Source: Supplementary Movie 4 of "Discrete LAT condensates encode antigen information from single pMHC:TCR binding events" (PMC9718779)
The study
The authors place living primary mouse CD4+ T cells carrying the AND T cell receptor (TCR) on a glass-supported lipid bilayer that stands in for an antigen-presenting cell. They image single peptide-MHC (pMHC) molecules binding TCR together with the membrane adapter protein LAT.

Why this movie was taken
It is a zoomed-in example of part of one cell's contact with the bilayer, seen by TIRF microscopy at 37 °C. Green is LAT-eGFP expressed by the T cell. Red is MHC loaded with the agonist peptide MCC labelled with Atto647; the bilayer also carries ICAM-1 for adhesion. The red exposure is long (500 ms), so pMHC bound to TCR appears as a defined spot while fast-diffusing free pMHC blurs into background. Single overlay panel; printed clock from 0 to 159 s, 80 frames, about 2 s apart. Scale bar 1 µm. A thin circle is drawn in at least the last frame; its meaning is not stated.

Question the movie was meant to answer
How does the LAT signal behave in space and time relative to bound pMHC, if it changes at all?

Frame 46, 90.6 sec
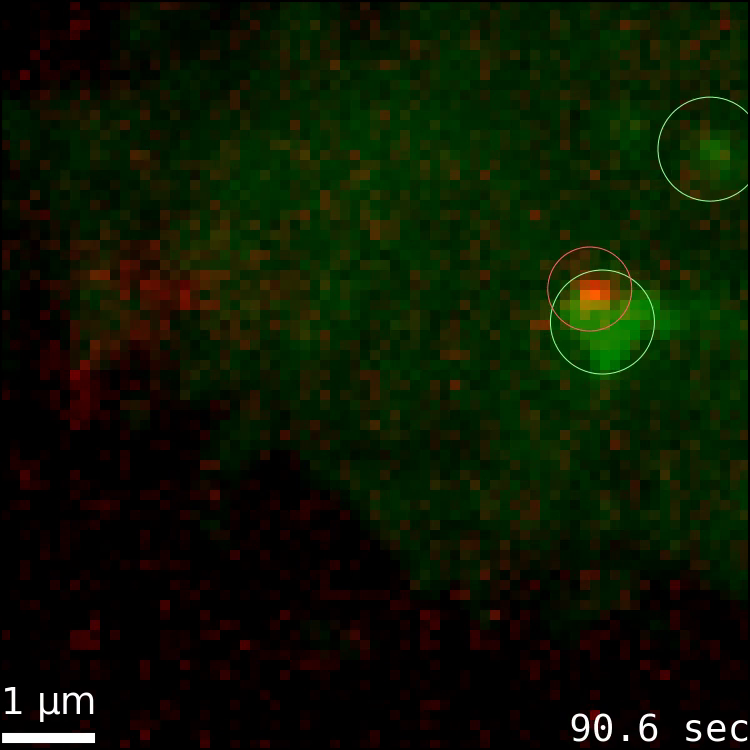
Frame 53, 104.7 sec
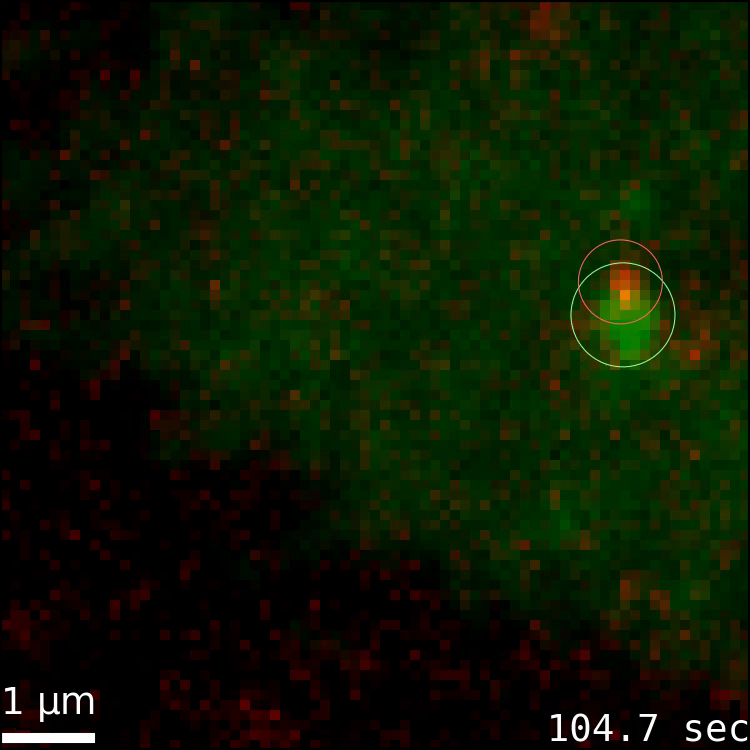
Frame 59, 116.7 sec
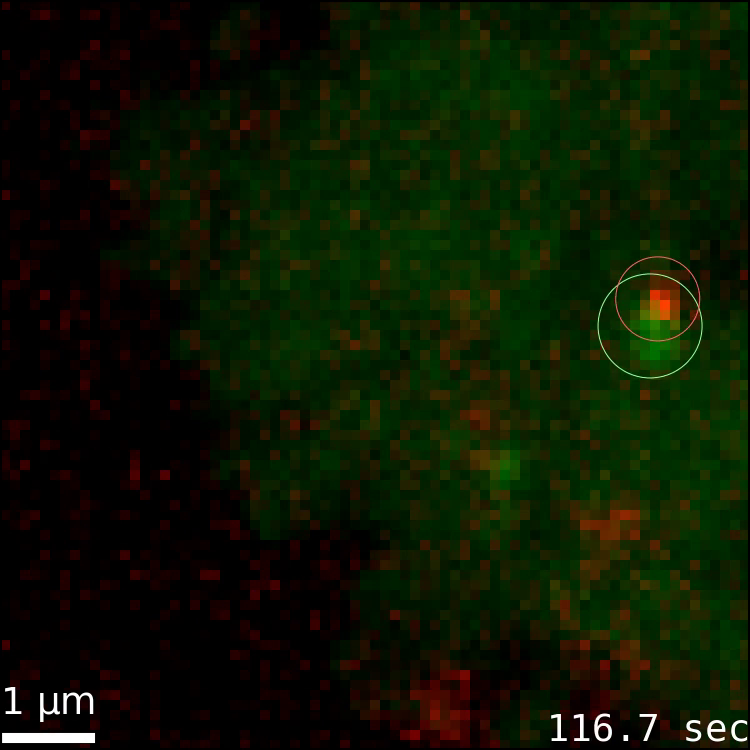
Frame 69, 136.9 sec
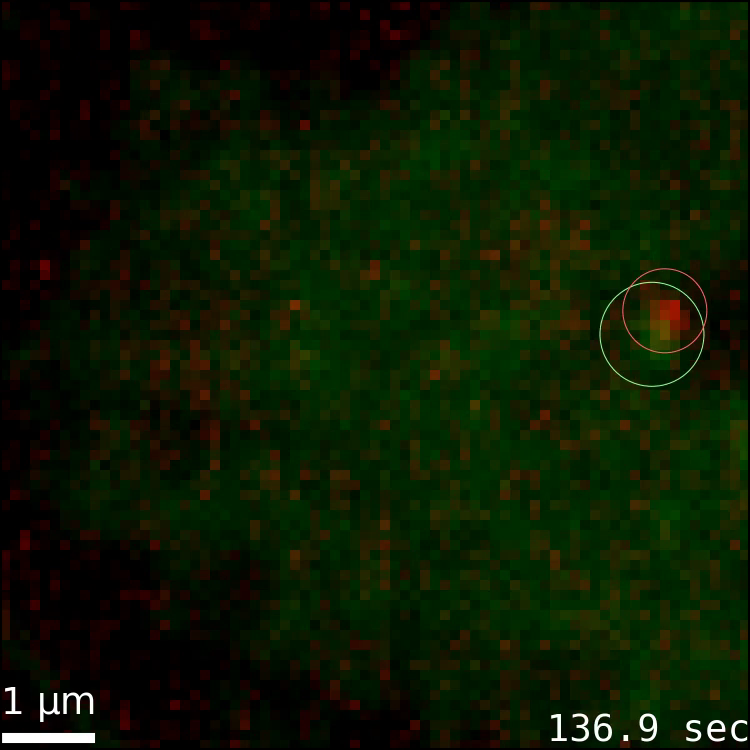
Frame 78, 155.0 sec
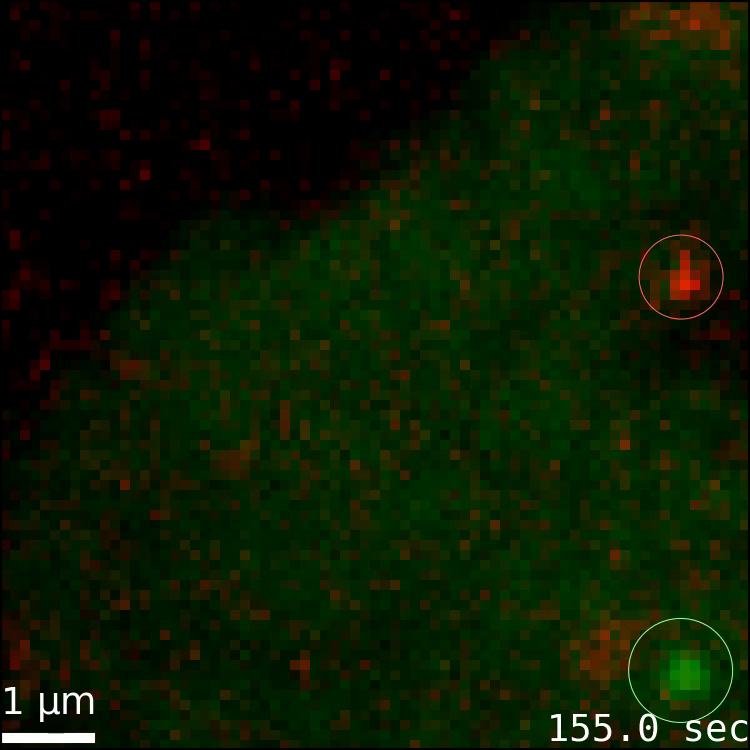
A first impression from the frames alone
LAT cluster dissolves while the same ligand stays bound, and does not re-form. Frames: LAT shrinks from about 95 s and is lost by about 145 s, yet the pMHC spot lasts to 155 s with no visible new cluster in those 10 s. Surrounding LAT dims little and a new LAT spot forms 4 µm away by 149 s, so bleaching or cell-wide exhaustion is unlikely. Inference: cluster lifetime is set locally, by phosphatases, negative feedback or internalisation, possibly leaving the receptor refractory. Local membrane lift beside it remains a rival.

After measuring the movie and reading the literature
LAT cluster fades while its ligand stays bound
A signalling cluster set off by one bound ligand fades away about ten seconds before the ligand leaves, and the source paper already describes and plots this behaviour.

In this T cell a single pMHC binds its receptor at about 12 s and a LAT cluster appears beside it at about 48 s. The first reader noted that the cluster then vanishes while the ligand stays. For this one event the pixels agree. Net local LAT falls from 2319±334 (frames 40-50) to 161±75 (frames 74-78), the level before the cluster; the pMHC spot falls only from 113 to 89 and lasts to 155 s. The bond outlives the cluster by 10-12 s, though a faint remnant cannot be excluded.

No membrane dye was imaged, so lift cannot be tested directly. A LAT-dark patch does grow beside the spot and lowers local background by about 40%, but it is absent at frame 64, when about 64% of the cluster signal had gone. Bleaching does not fit: cell LAT is steady and a bright new spot appears about 4.3 µm away.

In Movie 5, one other movie, 11 of 14 long pMHC tracks with a clear LAT episode kept their pMHC at least 10 s after LAT was gone; choosing long tracks inflates that fraction. Ten of those 11 lost net LAT across the end point, 7 of the 10 without local dimming or dark growth; 3 did show it. One of the 11 gained a strong second LAT spot about 90 s after its track began, with other bonds within about 1 µm, and two had weak or diffuse late LAT. So failure to re-form is seen here for 10 s in one event, not as a rule.

The source paper reports this. Condensates are self-limiting, live about 30 s on average, and can dissipate before the originating complex dissociates. Fig. 1h's timings match Movie 4, so it very probably plots this event. Supplementary Fig. 2a says all condensates grow and decay, and Supplementary Fig. 3 shows LAT ending under bound TCR. The refractory idea is there too: nucleation falls to essentially zero after 60-90 s even if the receptor stays engaged, ascribed to localised negative feedback. Supplementary Discussion 2 offers ubiquitylation, ZAP-70 inactivation or central location. Earlier microcluster work ties signal decay to c-Cbl.

The observation stands; the interpretation is partly supported. Local loss is seen; its mechanism is untested, and a 10 s tail is too short to show a refractory receptor when the mean delay is about 23 s (inference). Nothing is left as new beyond one ambiguous second cluster.

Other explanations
1. Membrane lift or central LAT exclusion. For: a dark patch reaches 0.34 µm and background drops about 40% late in Movie 4; 3 of 10 Movie 5 events also show local dimming or dark growth. Against: most of the loss precedes the patch; 7 of 10 Movie 5 events lack it; the bond should hold the membrane close (inference). About 6% as main cause.
2. GFP bleaching. Against: steady cell LAT and a new bright spot; FRAP shows exchange in growth and decay. About 1%.
3. The cluster drifts away. For: it sits up to 0.3 µm from the pMHC. Against: it dims in place and no bright spot leaves in the frames. About 2%.
4. Late red spot is another or a stuck pMHC. Against: continuous track, steady intensity, and under 1% immobilised pMHC reported. About 1%.

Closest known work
PMC9718779 (source, opened): same finding, very probably the same event; nothing is left as new.
PMC6336795 (opened): c-Cbl arrival coincides with decay of Grb2 at LAT signalling domains; Jurkat cells on anti-CD3, no single ligand.
PMC7870797 (review, opened): LAT microclusters disassembled by Cbl, endocytosis and phosphatases.
PMC7034843 (opened): LAT ubiquitylation controls recycling and degradation, not internalisation rate; bulk.
PMC13643308 (opened): reconstituted LAT condensation; no match for lifetime or dissolution terms.

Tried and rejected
- Lift as sole cause: rejected for most of the loss and in 7 of 10 Movie 5 events; not excluded for the last part, or in the other 3.
- GFP bleaching or cell-wide exhaustion: rejected.
- Red-to-green crosstalk: none measured.
- 'Never re-forms': not kept as a general claim; 1 strong and 2 weak later LAT signals among 11.
- LAT runs of 3 frames were not counted. The control's 95th percentile is inflated by real clusters, so the threshold is strict and may call LAT lost early: residual net LAT is 8-16 after loss in 10 of 11.
- Not runnable: membrane dye; SHP-1, CD45 or ubiquitylation perturbation.

